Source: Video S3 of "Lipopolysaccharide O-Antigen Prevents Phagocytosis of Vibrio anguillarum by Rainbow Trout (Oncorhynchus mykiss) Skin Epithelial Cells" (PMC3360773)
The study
The authors isolate motile epithelial cells from the scales of rainbow trout (Oncorhynchus mykiss), add the fish pathogen V. anguillarum, and test which bacterial surface components affect how the cells deal with the bacteria.

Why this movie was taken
It is one of a set comparing bacterial strains. Here the bacteria are an in-frame deletion mutant, Δwzt, defective in transport of O-antigen (the outer sugar chain of lipopolysaccharide). No mannose pretreatment is listed for this movie. Bacteria were added at 10^5 per ml to cells on poly-L-lysine-coated glass, which helps hold the highly motile bacteria in view. Single greyscale panel without fluorescent markers; live-cell microscope, 60×/1.40 oil objective, deconvolved. The paper describes these cells as having one canoe-shaped lamellipodium at the leading edge and a cell body at the back. Recordings were made for 20 min at 30 frames per second; the real time covered by this clip is not stated. No clock or scale bar is visible in the supplied frames.

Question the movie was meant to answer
What happens to Δwzt bacteria, and to the epithelial cell, when a migrating cell comes into contact with them?

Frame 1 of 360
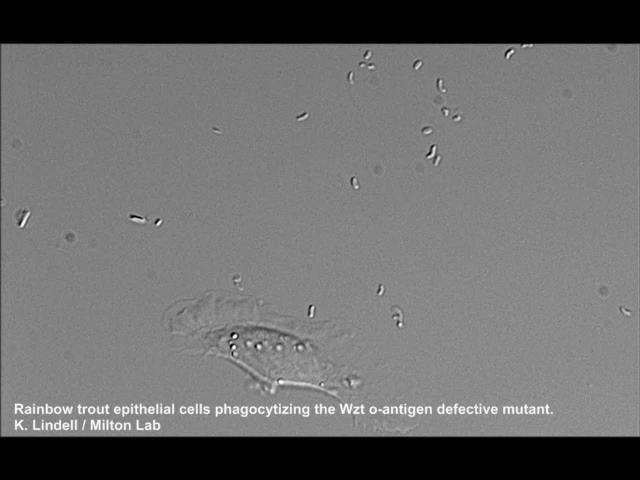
A fish-scale keratocyte is spread on the glass with its broad, thin lamellipodium facing a field of V. anguillarum, and its thicker cell body behind. In keratocytes generally, actin polymerises against the front membrane while actomyosin contracts at the rear and helps move the body forward, and in the fish this fast crawling closes skin wounds. The taut rear margin fits that contractile arrangement, although one frame cannot show movement. A small group of rounded bulges already hangs from a kink in it; they could be blebs, attached vesicles or bound debris. The front is uneven, rounded on one flank and ragged with fine folds on the other.

The bacteria are short, slightly curved rods, single or in small groups, mostly in sharp focus and so probably held on the poly-L-lysine. The faint, round, blurred spots need not be bacteria. The Δwzt mutant cannot export O-antigen, so its lipopolysaccharide should lack the outer sugar chains, exposing core sugars and other surface molecules. The experiment asks whether a keratocyte can still bind and internalise such cells.

A few bacteria lie at or just ahead of the lamellipodium, but none is clearly being taken up. Several round, refractile bodies already sit in the cell body; they could be vesicles, granules or earlier-ingested bacteria. The caption names phagocytosis, but this frame alone does not show it.

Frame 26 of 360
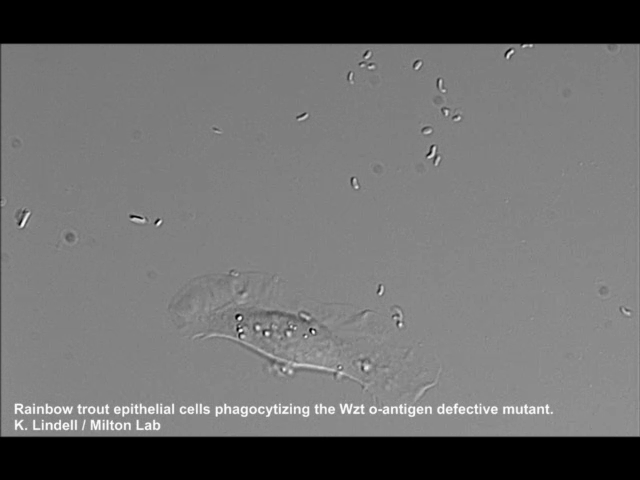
The keratocyte is now crawling, and its advance brings it into contact with bacteria that had stayed put on the glass. The lamellipodium has pushed forward while the taut rear margin followed, consistent with actin assembly in front coupled to contraction behind. The refractile bodies travelled with the cell body, so they are carried by the cell, though their identity remains open.

The rod just ahead of the cell body stood still as the cell approached, then pivoted through several angles within a few frames before lying along the front of the body, with weaker contrast. The timing suggests that the cell captured and turned it. This shows binding, but not a closed phagosome; the rod could be on, under or inside the lamellipodium.

The particle at the leading edge proves to be two bodies, and the cell treats them differently. One stays on the rim. The other, probably a bacterium, leaves the rim and is swept back over the glass by about one rod length in some six frames, while the cell body advances far less. Movement against the crawling direction fits coupling to retrograde actin flow, which carries surface-bound beads rearward in fibroblast lamellipodia (PMC5299216). Bacteria away from the cell did not move, which argues against flow of the medium.

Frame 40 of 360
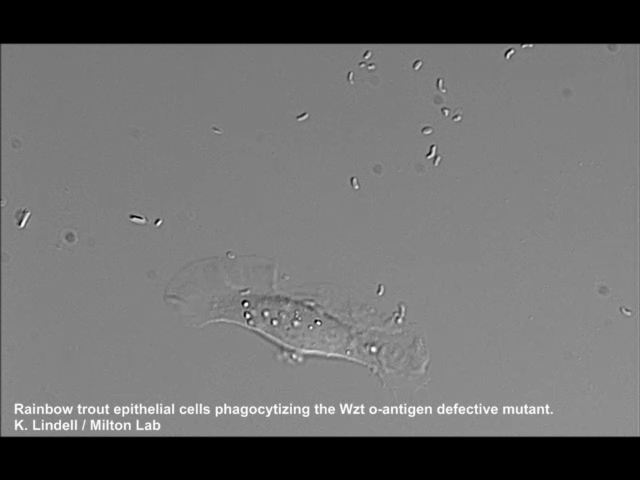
The keratocyte is now carrying bound rods with it as it crawls. The rod captured first has kept its place along the front of the cell body while the body advanced, so it has come off the glass and is coupled to the cell. The body swept back from the rim now resolves as a second rod. It slips slightly farther back, turns flat and stops just in front of the cell body; once the body has closed on it, it moves forward with it. The earlier slip supports attachment to retrograde-flowing actin or membrane, and the change of direction near the body suggests that its coupling then changed.

The particle at the leading edge behaves differently: it rides forward on the rim and is not drawn inward. The far flank ruffles and pulls in as its front reaches a bacterial pair, which shifts slightly. Rods still clear of the cell have not moved.

Without O-antigen the bacteria can evidently still bind; whether either rod is enclosed remains unresolved.

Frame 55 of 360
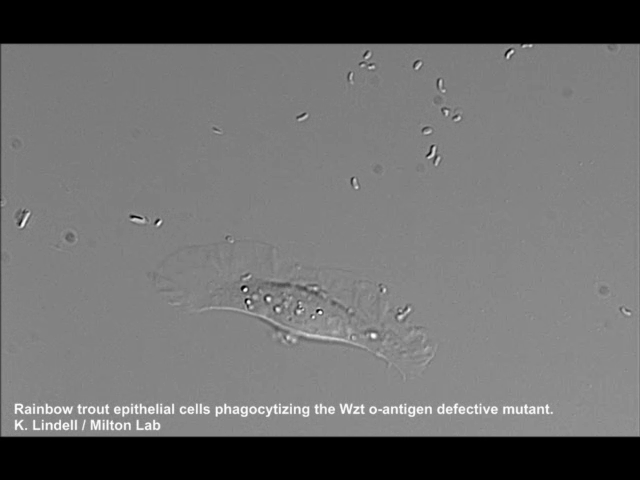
The keratocyte's lamellipodium is now engaging more bacteria across its width, and each changes orientation only once the cell's front has reached it. The lone rod ahead of the far flank stayed put until the advancing edge arrived, then abruptly shortened to a compact spot, probably tipped on end by the membrane. The neighbouring pair swung to a new angle slightly earlier without moving far. Free rods elsewhere stayed still, so force from the cell's actin-driven membrane is likelier than bacterial swimming, although flagellar motion of a loosened rod is not excluded.

The far flank, previously ruffled and drawn in, has spread again into a ribbed fan, so meeting these bacteria has not stalled protrusion. The two rods captured earlier still advance just ahead of the cell body, and the rim particle still rides the edge. Their stable positions support firm attachment, but neither has visibly passed into the cell body, so engulfment remains unproven.

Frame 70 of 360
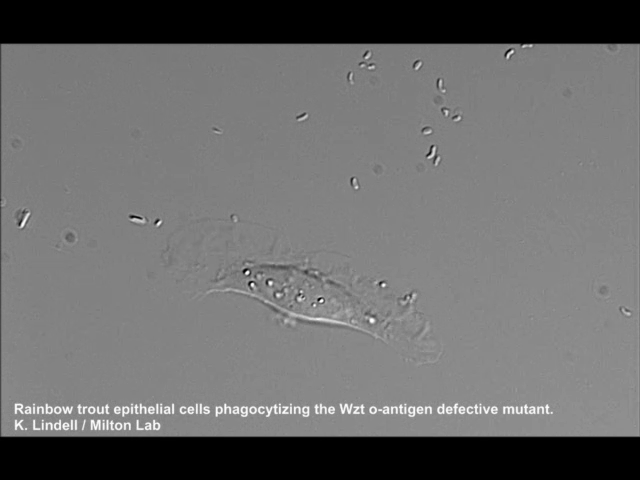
The keratocyte keeps crawling with its load, and the bound bacteria now differ in how tightly they are coupled to it. The pair near the far flank rocks through several angles, then is carried forward as the cell advances, so it has come loose from the glass and is held by the cell. The upended rod beside it makes little net progress while the cell body closes in, so it may still be partly stuck to the substrate or be slipping rearward on retrograde-flowing actin.

The rod off the front corner of the cell body is furthest along. It draws closer to the body and fades against its margin, as expected if membrane is covering it or it is sliding over or under the thicker cytoplasm. No closed phagosome is visible.

The near flank narrows while the far flank loses its trailing spike and rounds up, probably as old adhesions release. The rim particle is still pushed ahead, and free rods remain still.

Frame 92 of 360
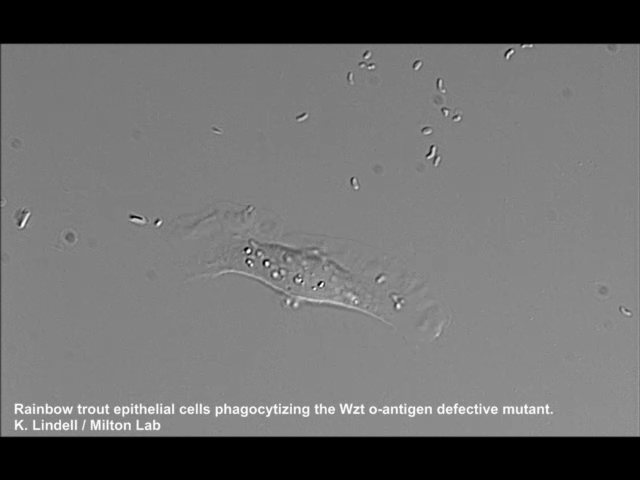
The keratocyte carries its upended far-flank rod forward and then starts to draw it back. The rod falls flat early and rides forward by about one rod length. It then swings through several angles while slipping back over the glass by more than half that distance, even though the cell body keeps advancing. The bound pair collapses into a compact cluster and also slips back. Last interval the pair was carried forward, so the coupling is changeable. Retrograde actin flow is the likeliest cause of the backward slip; intermittent grip on the glass could explain a stop, but not a backward movement.

The rim particle lengthens and tilts, so it is probably a rod previously seen end-on. It now lies among fresh folds of the near lamellipodium, which buckles there as the central front spreads into a broader sheet.

At the far end of the cell body, a bright elongated body dims into granular cytoplasm. The cell has carried it since the first frame, so it was not captured here; it may be an organelle or something bound earlier, and a shift in focus could account for the dimming. No phagosome is resolved, and bacteria not yet touched stay still.

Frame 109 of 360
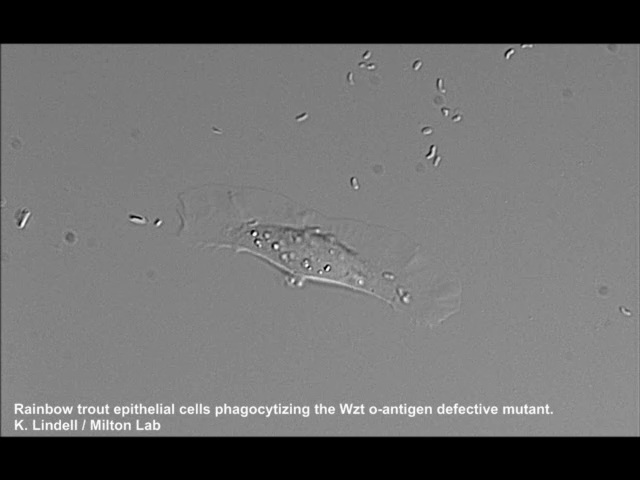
The keratocyte has unfolded its buckled near flank into a broad, thin sheet, restoring a nearly continuous lamellipodium while the cell body keeps advancing. Renewed actin-driven protrusion with firmer adhesion probably flattened the folds. The rim particle loses contrast and shrinks to a small spot among them, perhaps as a rod tips back on end. It rides the edge for most of the interval, then the edge extends past it and it lies within the lamellipodium.

On the far flank, the previously upended rod completes its backward slip. It moves rearward over the glass for the first half of the interval, turns flat, then reverses and starts forward beside the body's tapering end. As with the second rod, the reversal comes as the body reaches it, probably where rearward-flowing actin gives way to material moving with the body. The neighbouring cluster moves forward less than the body, so both now lie beside that end.

The bright body at that end persists as a compact spot moving with the cytoplasm. This fits cargo inside the cell or attached to it, but no enclosing membrane is resolved.

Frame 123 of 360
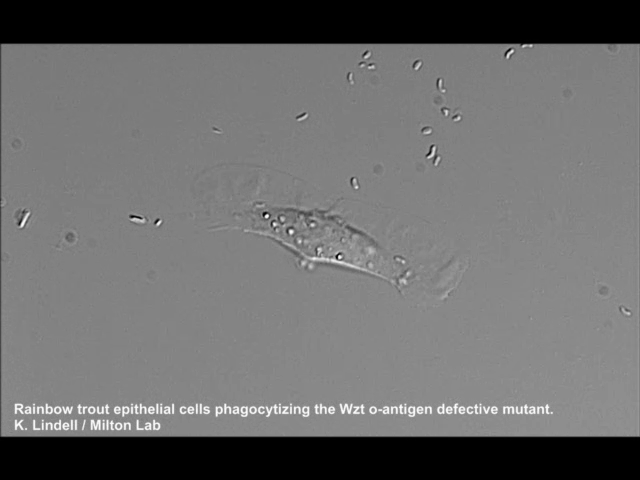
The keratocyte now carries its far-flank rod at nearly the pace of the cell body, in its flat orientation. It has therefore come free of the glass and is coupled to the body, either on the surface or beneath membrane. The neighbouring cluster also moves forward but shifts less sideways, so the tapering end of the body closes on it, and late in the interval it broadens and turns against that tip. Most of this contact comes from the body advancing, with no clear rearward pull on the cluster.

The former rim particle, now well behind the leading edge, slips slightly rearward and then fades from view within the lamellipodium. Uptake would explain this, and so would a change of focus or tilt. The rod captured first, which has ridden along the middle of the body's front, also merges with the dark front seam. The second rod, at the front corner, keeps a distinct outline, so its earlier fading did not mark completed uptake. No phagosome is resolved.

The near flank draws in its side while protruding forward, probably by releasing lateral adhesions. The central front nears another rod, which has not moved.

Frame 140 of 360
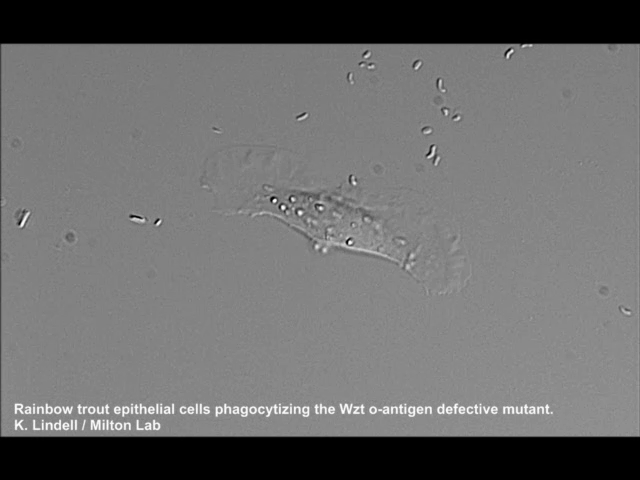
The keratocyte is now taking its far-flank rod against, and perhaps into, the edge of its cell body. The rod advances with the body but does not share its sideways shift, so the cytoplasm closes on it, and its crisp outline fades as it comes to overlap the granular margin. Membrane covering the rod would explain this, and so would the rod lying over or under thicker cytoplasm. The neighbouring cluster keeps pace with the tapering tip, so it now seems firmly coupled, while the second rod captured still rides outside the front corner with a clear outline.

The central front reaches a new rod. It stays still until late, when the thin edge puckers beside it, then tilts and is nudged slightly forward, which again points to force from the cell.

On the far flank, the lamellipodium raises a sharp ruffle that flattens into a ribbed, scalloped sheet. Protrusion there probably outran adhesion before the membrane reattached. No bacterium is visible in that fold, so it need not be phagocytic.

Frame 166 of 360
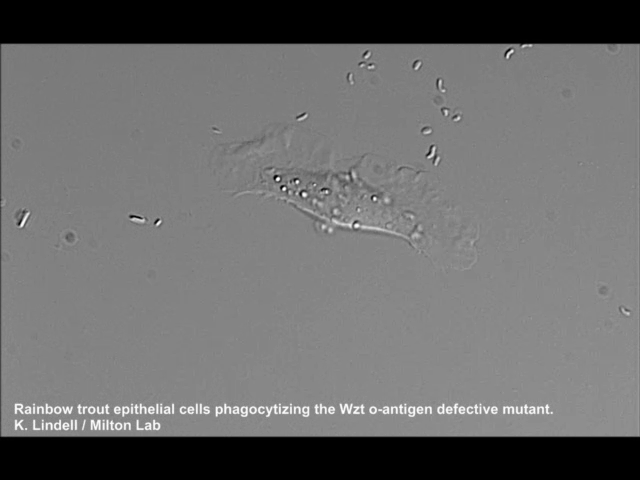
The keratocyte captures the new central rod and draws it rearward, again showing active inward transport. The rod first stays nearly still, then within a few frames slips back over the glass by most of a rod length, against the direction of crawling, and loses contrast. This cannot be explained by the body advancing, so attachment to retrograde-flowing actin or membrane is likely. Once it meets the front of the cell body, it reverses and is carried forward, as the second rod and the far-flank rod did, while the lamellipodium extends well past it. It is captured, but may still lie on, under or within the cell.

The far-flank rod persists as a faint oval travelling with the margin of the body, so attachment is stable but enclosure remains unproven.

The near flank brings its outer corner up to a small rod, then folds and pulls back, leaving the rod unmoved. Contact there, if it occurred, did not produce capture. The central front meanwhile spreads as lobes toward another pair, which is still motionless.

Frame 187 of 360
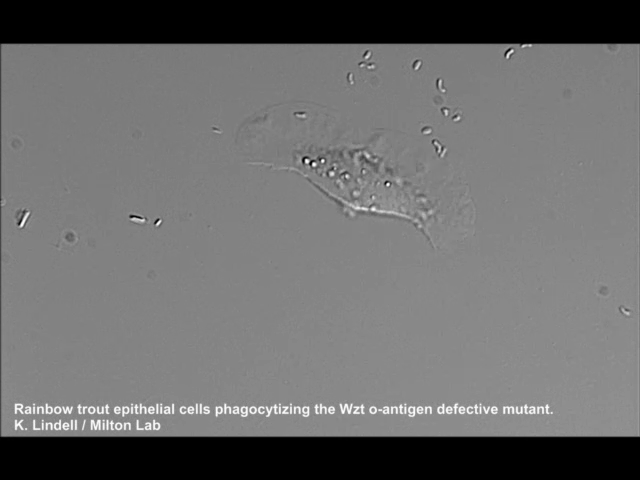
The keratocyte spreads its lamellipodium past the rod ahead of its near flank, trapping it within the cell's footprint without yet drawing it inward. The rod holds still until the edge touches it, then turns flat and rocks while staying almost in place. By the end, a smooth rim lies well ahead of it. Unlike the central rod, it shows no clear rearward transport, so its hold on the glass probably still resists actin flow. Its outline stays crisp, and whether membrane passed over or under it is unclear.

The central rod travels forward with the cell body but loses its distinct outline among thick folds at the body's front. Enclosure or simple overlap could explain this.

The advancing front also reaches the far pair, which swings abruptly at the end, again on contact.

Meanwhile the near flank flattens its folds into a rounded fan and pulls in its outer corner, leaving the small rod behind. The vesicles at that end crowd together as the body shortens, probably through rear contraction.

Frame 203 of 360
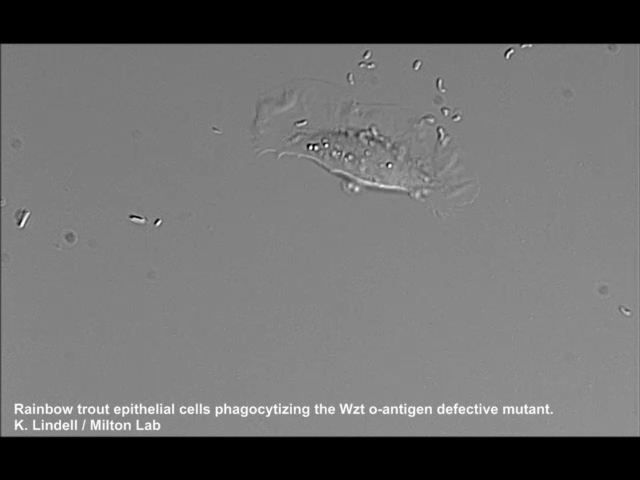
The keratocyte now draws the rod beneath its near-flank lamellipodium's footprint rearward, after it held its place in the last interval. The rod slips steadily back over the glass and tilts while the cell body moves up to meet it, so both closing motions shrink the gap. As with the central rod, transport against the crawling direction points to coupling with retrograde-flowing actin or membrane, probably once its grip on the glass gave way. Its outline stays crisp and enclosure is unproven.

The far pair and the oval bacterium beside it do the opposite: the cell pushes them forward. The pair closes into a straighter line as a sharp crease forms behind it, and the oval loses contrast at the membrane edge. The front is probably buckling against this load.

Both flanks wrinkle, and the near one pulls inward, with scalloped retraction fibres at its rear corner, suggesting that adhesions are peeling unevenly under contraction. Bacteria not yet reached remain still.

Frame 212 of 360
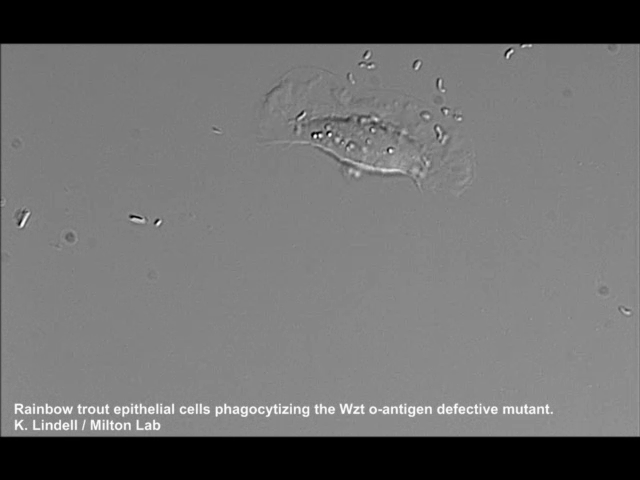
The keratocyte now carries the near-flank rod forward instead of drawing it rearward. The rod advances and swings from nearly flat to oblique, but covers only a little over half the cell body's distance, so the body closes on its lower end. A second elongated body protrudes from the corner of the cell body there, probably the rod carried at that corner since early in the movie. The central rod reversed in the same way on reaching the body, probably where rearward actin flow gives way to cytoplasm moving with the cell. The near-flank rod's outline stays crisp and no enclosing membrane is visible.

The far pair is no longer being pushed. It stays almost in place and bends open as the body approaches, suggesting it still grips the glass. The near-flank rim advances to another rod, which fades without shifting, probably as membrane first touches it.

At the rear, the scalloped fibres of the near corner straighten into one taut strand, while the far flank pulls in and leaves a short spike. Both fit myosin-driven retraction peeling off the last adhesions.

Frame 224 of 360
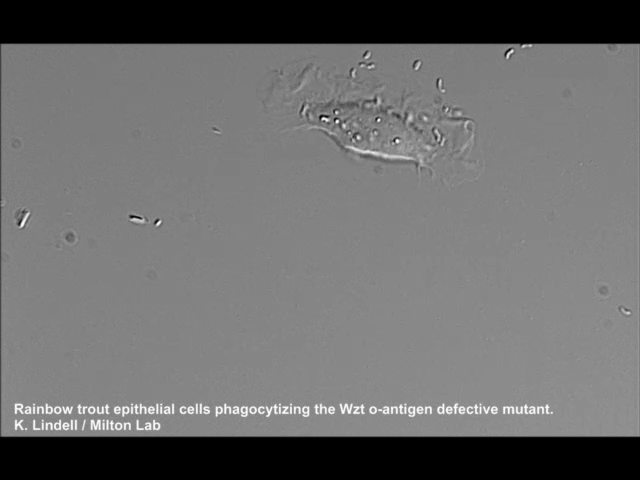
The keratocyte's far flank is buckling around the bacteria it has overrun. A sharp ridge rises in this lamellipodium and lengthens into a hooked fold that ends beside two small bacteria at the front, which are drawn into line with it. Membrane there is probably being compressed between continued protrusion and bacteria that resist movement. The fold could help wrap them, but an earlier ruffle on this flank formed with no bacterium in it, and no closed cup is visible.

The bent far pair and the oval slip slightly rearward while the body advances, consistent with weak coupling to retrograde-flowing actin. The near-flank rod still moves forward more slowly than the body, then swings upright against its tip, where it can no longer be cleanly separated from the second body at that corner. Its crisp outline does not settle whether it is inside, because vesicles in the cytoplasm look just as sharp. The near rim now nudges and turns the rod that only faded last time, so contact has become a mechanical hold.

Two refractile bodies in the near end come together into one elongated outline, probably vesicles pressed together by contraction; fusion is not resolved. Retraction fibres at the far rear corner mark adhesions still peeling, while the bulges at the rear margin fade from view.

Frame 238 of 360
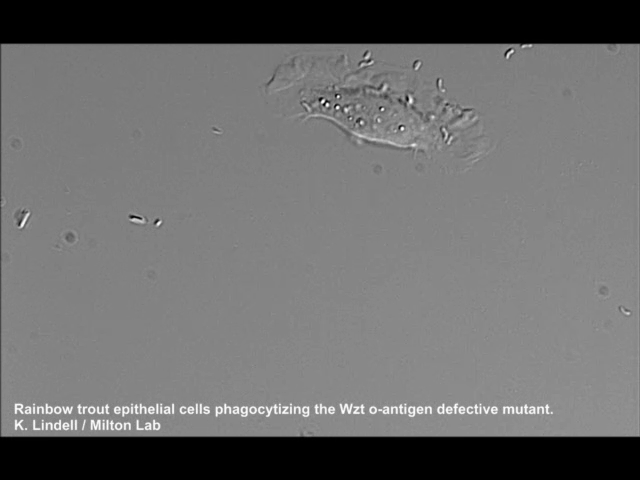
The keratocyte is overrunning bacteria on its far flank while its near-flank sheet gathers into a fold. The bent far pair moves sideways but barely forward. The body catches up until the pair, now straighter, lies beside its tapering end. The oval bacterium slips farther back until the front of the body meets it, then rides forward against that margin, repeating the earlier reversals. The hooked ridge breaks up into several shorter folds, with the two small bacteria tangled among them. This weakens the idea that the ridge was a wrapping cup; unstable adhesion under compression could produce such folds.

The near-flank rod lags again and swings from one slant to the opposite one as the body tip passes it. That freedom to pivot suggests it is loosely tethered rather than tightly enclosed. Late on, this flank draws in its outer side and raises a thick, sharp-edged fold, probably because contraction has outpaced adhesion. The rod nudged earlier at the near rim tilts, slides rearward away from the three bacteria ahead of it, and loses its outline within the lamellipodium. The cell has therefore drawn it in, though whether membrane closed over it is not resolved. Soon afterward the rim reaches those three bacteria and begins to turn them.

The two vesicles that seemed joined separate again, so they had not fused.

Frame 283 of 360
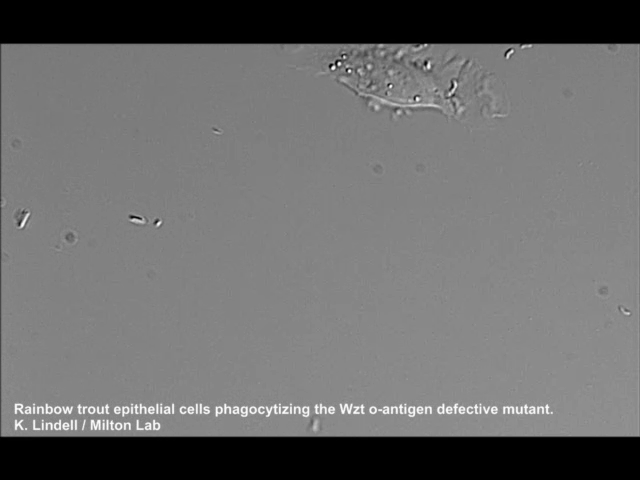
The keratocyte now carries the far pair along. These rods lagged earlier, but here they advance nearly as far as the cytoplasmic vesicles while the body closes in sideways, so they have probably come off the glass. Their outline softens against the body's tapering end, which could mean covering or overlap. A curved rod that stood ahead of this flank is engaged next: as the front reaches it, it tips up, slips rearward by about one rod length among the folds, then turns forward with the body as a crisp rod in line with the pair. The reversal matches earlier captures; enclosure is still not visible.

The central front also sweeps up the group of three and a single rod nearby. They turn at the rim, are overrun, and are carried forward until the front leaves the field, so their fate cannot be judged.

The near-flank rod swings flat, slides around the body tip onto the rear margin, then can no longer be separated from it; nothing is left on the glass there.

The bulges at the kink of the rear margin, which had faded, stand out again, and a second group appears nearer the far corner. They may be blebs, pushed out where membrane detaches from cortex, though attached vesicles are possible.

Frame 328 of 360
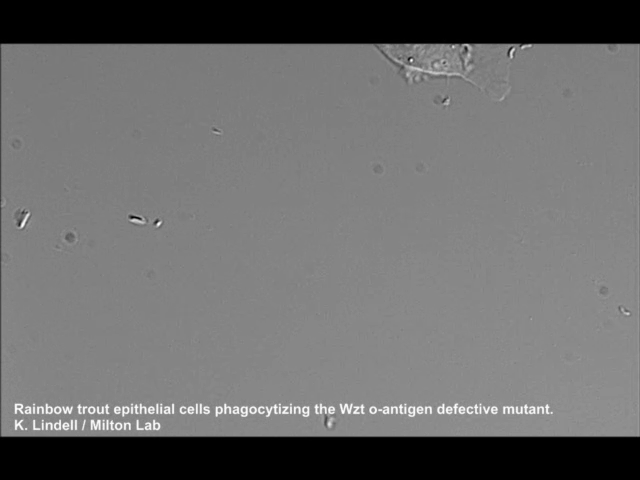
The keratocyte releases some of its catch, showing that binding does not guarantee retention. Early in the interval, a small bacterium-like object at the tapering end of the body stops advancing while the body continues. The rear margin slides off it, and it then stays fixed on the glass. A thin strand, probably a membrane tether or retraction fibre, still runs toward it at the end. This object was probably on the surface or beneath the cell when it was lost, with its grip on the glass outlasting its hold on the cell.

The object does not seem to be one of the far pair. The crisp rod and both members of the pair draw together into one chain and travel on with the body, still not visibly enclosed. It may be one of the small bacteria or cell fragments that had gathered at that corner; its identity is unresolved. The rear bulges also persist, so they are not rapidly retracting blebs. The far lamellipodium smooths its folds into a thin sheet and nears another rod, without clear capture yet.

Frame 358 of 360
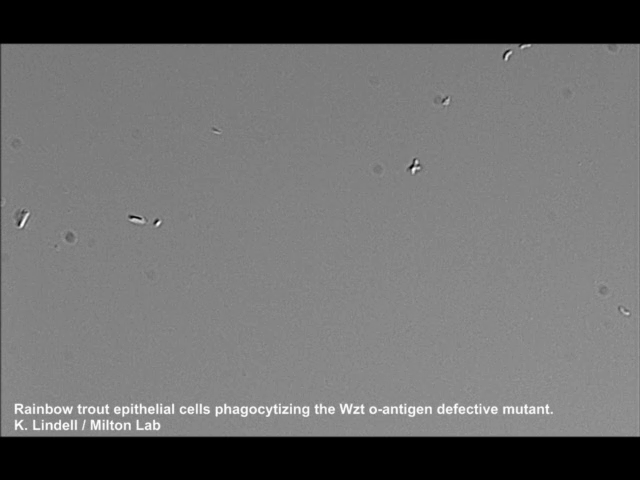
The keratocyte crawls out of view with its bound bacteria, its rear bulges still travelling with it until they too leave. The object it shed stays fixed on the glass, and no strand to it is visible any more, so the tether has probably broken or pulled away.

The rod beside the far lamellipodium is not carried off. It swings flat as the edge passes and tilts a little further while the last of that flank leaves view, staying roughly in place. This is contact without capture, by a bacterium probably anchored at one point. It then holds that tilt until the final image, where it suddenly stands upright again. A small cluster, probably bacteria, appears on bare glass behind the cell in the same image. Because both changes come in one frame step, recording time was probably skipped there, so neither can be timed. With the cell gone, the rod's last turn needs no force from it; its own flagellum or Brownian motion could suffice. Turning alone is therefore weak evidence of cell force, and sustained transport is stronger.

Overall, Δwzt bacteria are bound, transported and sometimes lost. Completed phagocytosis is plausible but never directly resolved here.

